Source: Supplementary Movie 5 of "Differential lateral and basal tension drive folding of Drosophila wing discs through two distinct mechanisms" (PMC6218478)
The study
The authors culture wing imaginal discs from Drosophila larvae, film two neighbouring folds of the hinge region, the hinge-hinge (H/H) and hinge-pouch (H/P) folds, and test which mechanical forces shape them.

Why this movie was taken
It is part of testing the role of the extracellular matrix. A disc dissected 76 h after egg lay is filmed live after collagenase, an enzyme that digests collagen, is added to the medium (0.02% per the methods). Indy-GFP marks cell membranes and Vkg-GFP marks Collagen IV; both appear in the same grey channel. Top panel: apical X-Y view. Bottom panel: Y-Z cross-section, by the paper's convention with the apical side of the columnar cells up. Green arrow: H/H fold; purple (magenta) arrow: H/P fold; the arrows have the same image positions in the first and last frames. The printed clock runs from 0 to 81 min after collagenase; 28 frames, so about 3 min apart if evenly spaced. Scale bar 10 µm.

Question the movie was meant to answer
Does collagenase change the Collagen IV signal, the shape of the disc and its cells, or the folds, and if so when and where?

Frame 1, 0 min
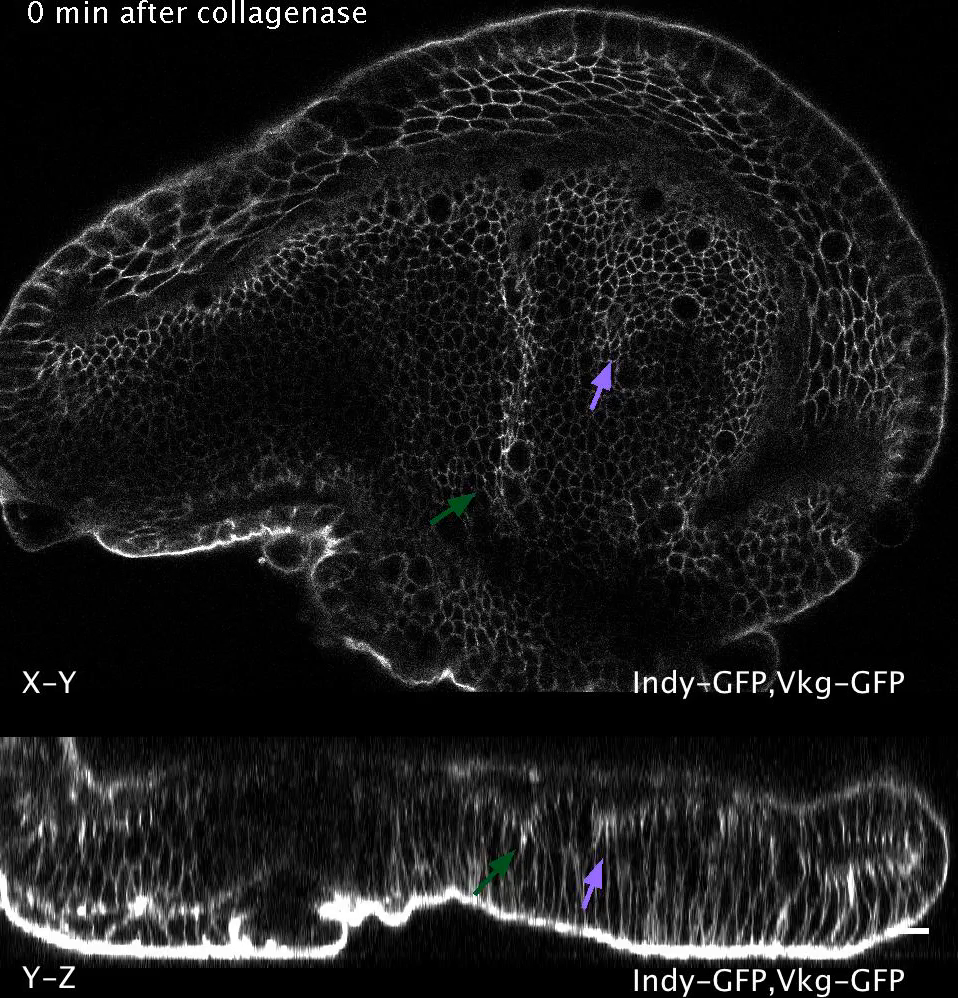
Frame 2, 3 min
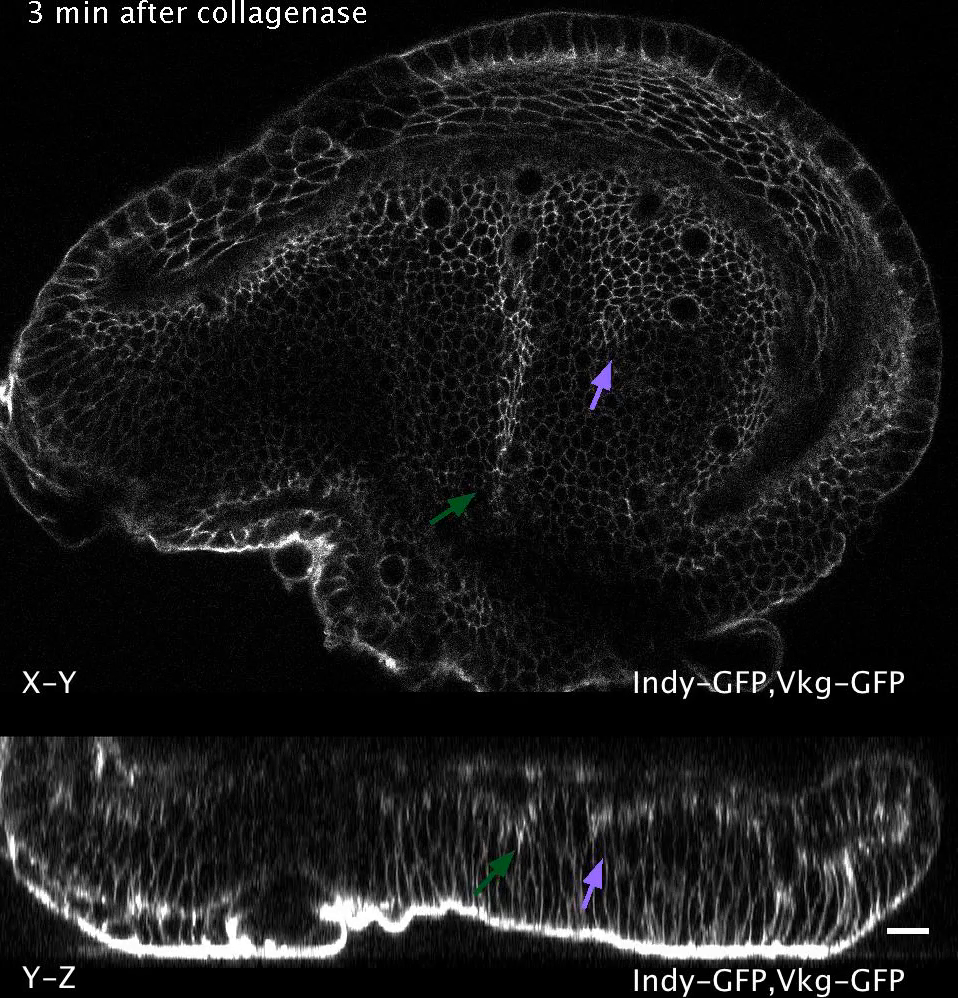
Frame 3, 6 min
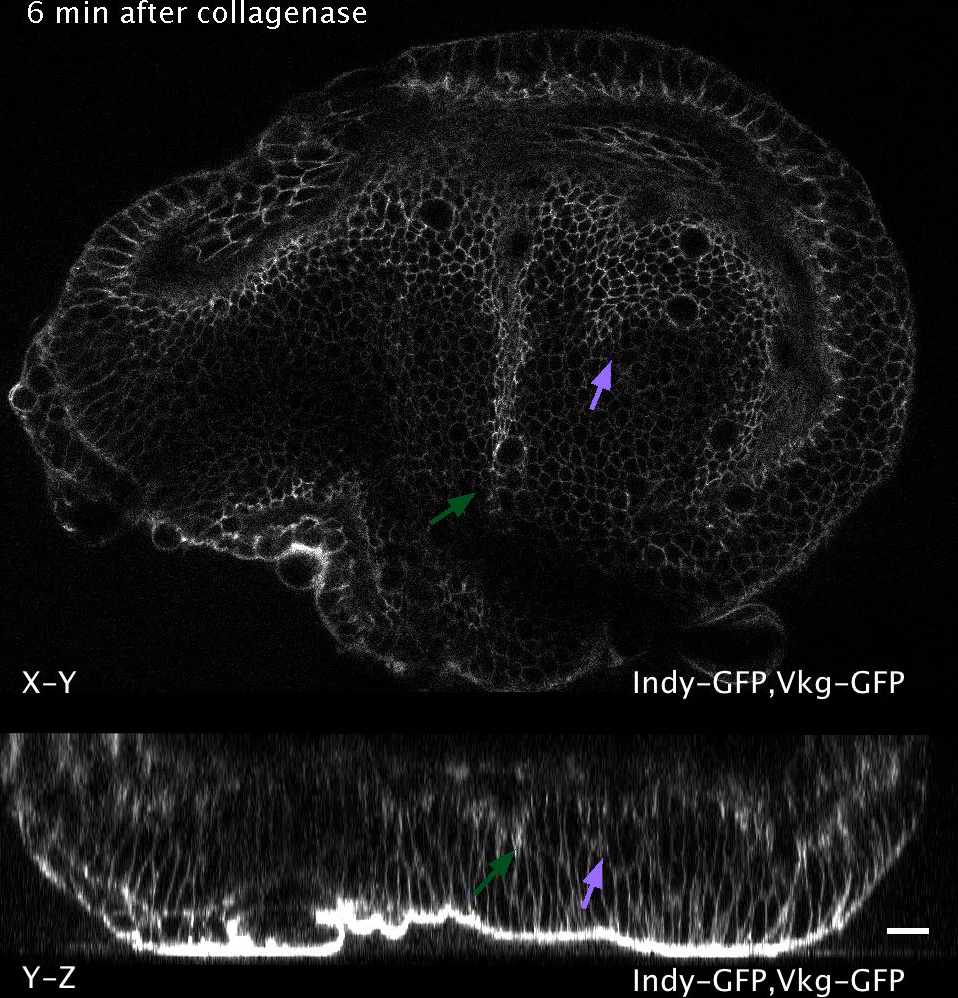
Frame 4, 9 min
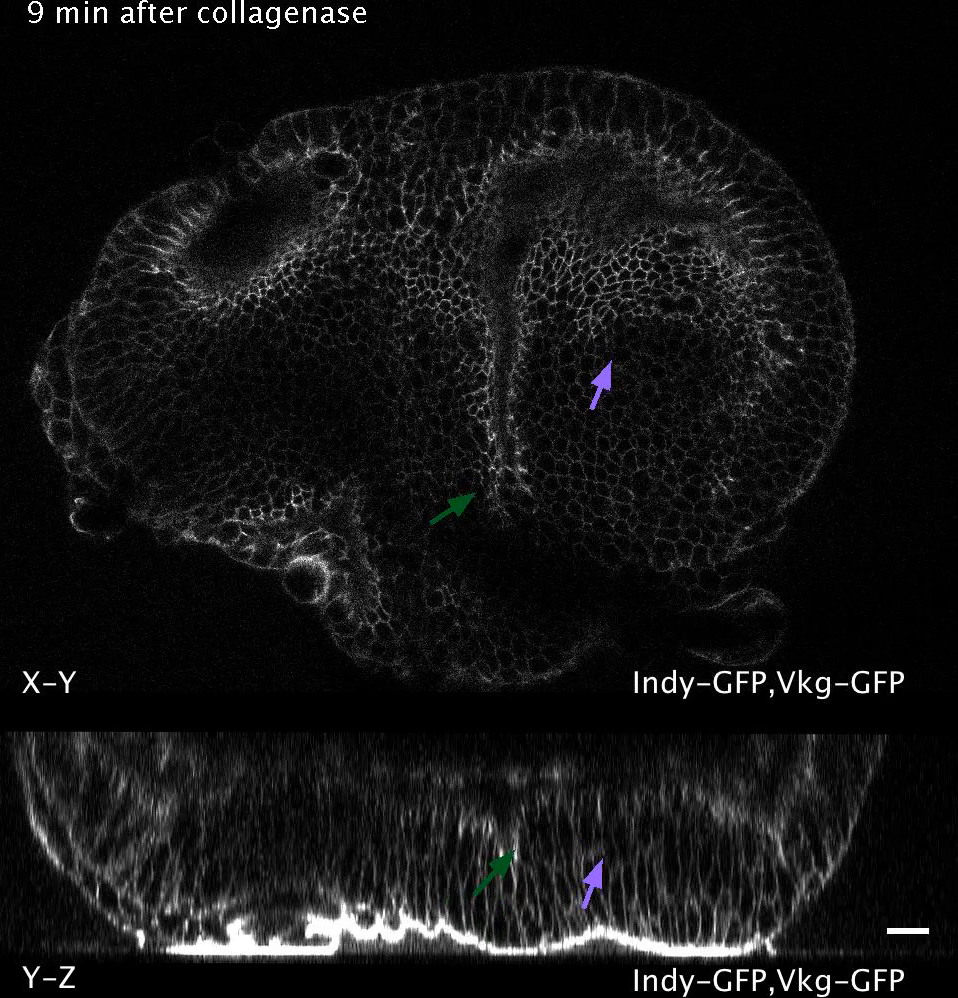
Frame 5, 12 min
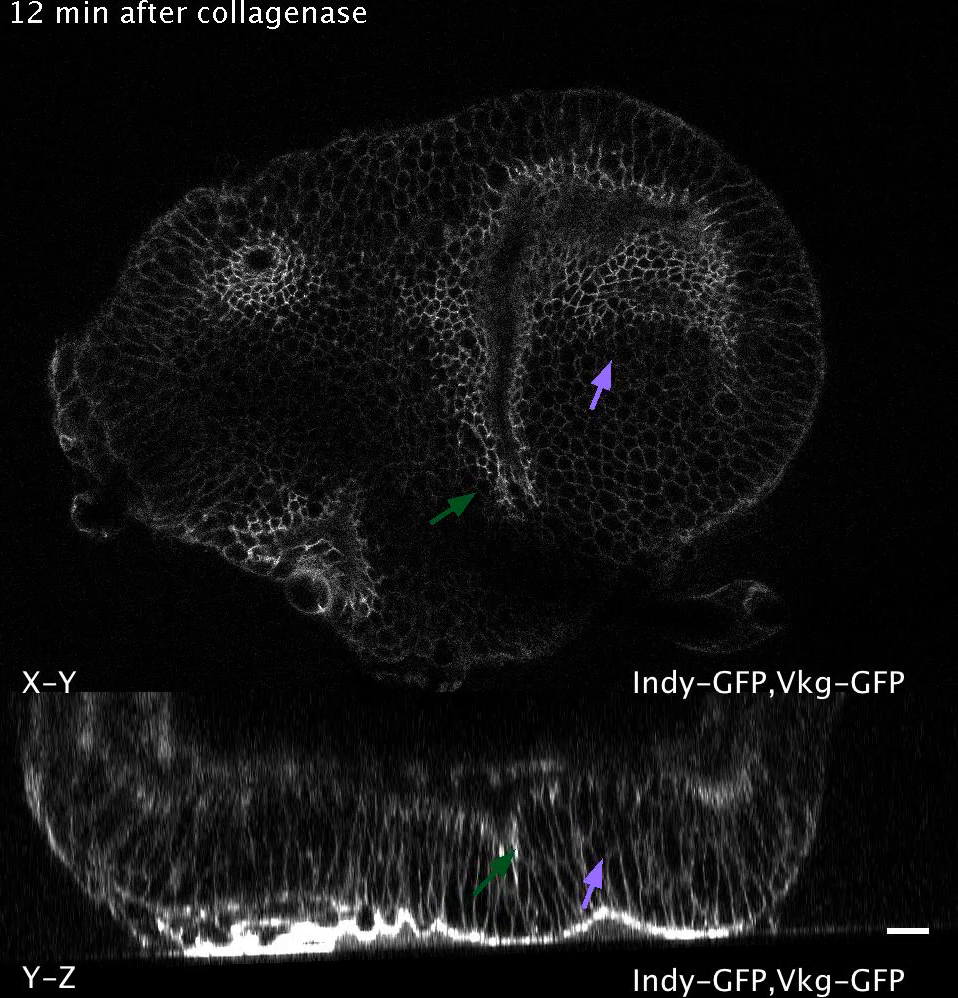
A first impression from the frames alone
The hinge's basal arch is lost early, and a similar arch returns about 70 min later without visible Collagen IV. Frames: at 0 min the hinge base stands clear of the substrate between the notum and the pouch floor. It sinks almost flat by about 9-15 min and stays near-flat for most of an hour. From 72-81 min it arches again in roughly the same hinge region. Inference: the first arch probably needed tensed matrix, but the second forms after the Collagen IV signal is gone. Either the hinge has a cell-intrinsic tendency to bend there, or the tissue happens to detach there. The notes treat the two events separately and never compare their positions.

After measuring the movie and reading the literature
Hinge base lifts again after collagen loss
In the one fly wing disc filmed with collagenase, the underside of the hinge settles onto the dish within about 12 minutes and lifts off again after about 70 minutes over an overlapping stretch but with a different shape; local detachment is the likelier reading, and its cause was not tested.

First, the limits. This is one disc, one section and one late arch; none of the four other movies opened uses collagenase. Cells were not followed in 3D, and adhesion to the glass and myosin were not tested, so the cause is inferred.

The hinge normally bends towards its basal side. Here its base stands about 13 µm off the substrate at 0 min, peaking on the notum side of the H/H fold. After collagenase the height falls from 54 to 16 px by 9 min and 11 px by 12 min. Saturated collagen-band pixels have fallen only 29% at 9 min, so the arch drops while much of the band is still bright. Release of basal tension fits the paper's laser cuts, but a whole-disc shape change is not excluded.

The middle hour is less flat than the first reader wrote. A small arch under the H/P fold vanishes by 15 min; a gap of about 5 µm persists where the rounded basal cells end; a notch opens near the pouch from about 42 min. Between 69 and 75 min these gaps join and the base under the former folds rises to about 11 µm, peaking near 13 µm. The second lift is real in this disc.

Is it the same arch? Columns near the centre hardly move sideways, so the two overlap. But tracking is weak early and near H/P, and a randomly placed arch overlaps as well 27% of the time. The shapes differ: one peak beside H/H at first; later two lobes, one beneath the former H/H fold, where the base is lowest at 9-12 min and in untreated Fig. 5e. The left third stays down.

As the late arch rises, the disc's lower edge retreats 12-50 px across x=450-650, forming a bay visible by eye. That suggests one side of a softened disc is lifting. The match is imperfect: at x=700 the base rises without edge retreat, at x=250-300 the edge retreats without a rise, and the correlation along x is only about 0.4-0.56. A separate measure of roll showed nothing. Local detachment is therefore a lean, about 55%; intrinsic re-bending about 20%.

The paper neither describes nor plots the late arch in what I read; Fig. 4 stops at 60 min. The nearest known result, PMC7480841, reports inversion of the pouch after collagenase, opposite in sign. Several embedded and free discs, filmed in 3D with marked cells, would settle it.

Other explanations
1. Collagen-independent tendency of the same hinge cells to arch. For: overlapping columns near the centre; both arches about 13 µm high. Against: overlap expected by chance (27%); peak moves from x=455 to x~520, beneath the former H/H fold, the low point of the base in frames 4-5 and in untreated Fig. 5e; left third stays down; two lobes. About 20%. 2. Tension or contraction of the disc margin or peripodial layer pulls the hinge up. For: the edge bay forms with the arch. Against: in PMC7480841 collagenase inverts the curve, the opposite sign; peripodial layer not resolved here. About 15%, and it could accompany detachment. 3. The section samples different tissue as the disc moves. For: centroid drift; section row unconfirmed. Against: continuous mid-cell traces through frames 8-28 and a visible gap under intact cells. About 10%. For the first arch, a rival to matrix release is a whole-disc shape change: the disc outline shrinks from 487,214 to 340,921 px by frame 5 (clipped by the frame edge early), and no untreated disc was filmed alongside. Noise and duplicate frames are excluded: the x=500-600 rise is about 30 px over 15-18 min and all consecutive frames differ.

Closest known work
Nearest: PMC7480841 (opened, passages): collagenase on 96 h discs inverts the bent pouch. Same: treatment, tissue, shape change after matrix loss. Differs: opposite curvature, pouch along the AP axis, no repeat arch in the hinge. Left as new: only that in one disc a hinge gap reopens about 70 min after collagenase. PMC6218478 (source, opened): loss of the initial shape is shown; the later arch is only in the movie. PMC13728232 (opened, passages): local Collagen IV loss in notum and hinge precedes concave-to-convex inversion at the larval-to-pupal stage, with basal hinge myosin activation; opposite sign, ecdysone-driven. PMC11961693 (opened, passages): local integrin weakening triggers basal folding at the wing margin; a possible mechanism for basal indentation, but other region and no collagenase in the passages read.

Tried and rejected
A low threshold for the base followed the substrate line and was replaced (a check against 14). First gap script failed on missing values. Matching XY rows to the section gave row ~357 in frames 1-3 and no stable answer later. Local vertical tracking during the lift gave low correlations and cannot say whether the apical side rises as much. Brightest-quartile centroid gave no roll signal. Tracks at x=600-700 were discarded for low correlation. Calling the edge retreat decisive was withdrawn: the match along x is only moderate. Literature: 4 searches found no returning hinge arch; this is not an exhaustive search.

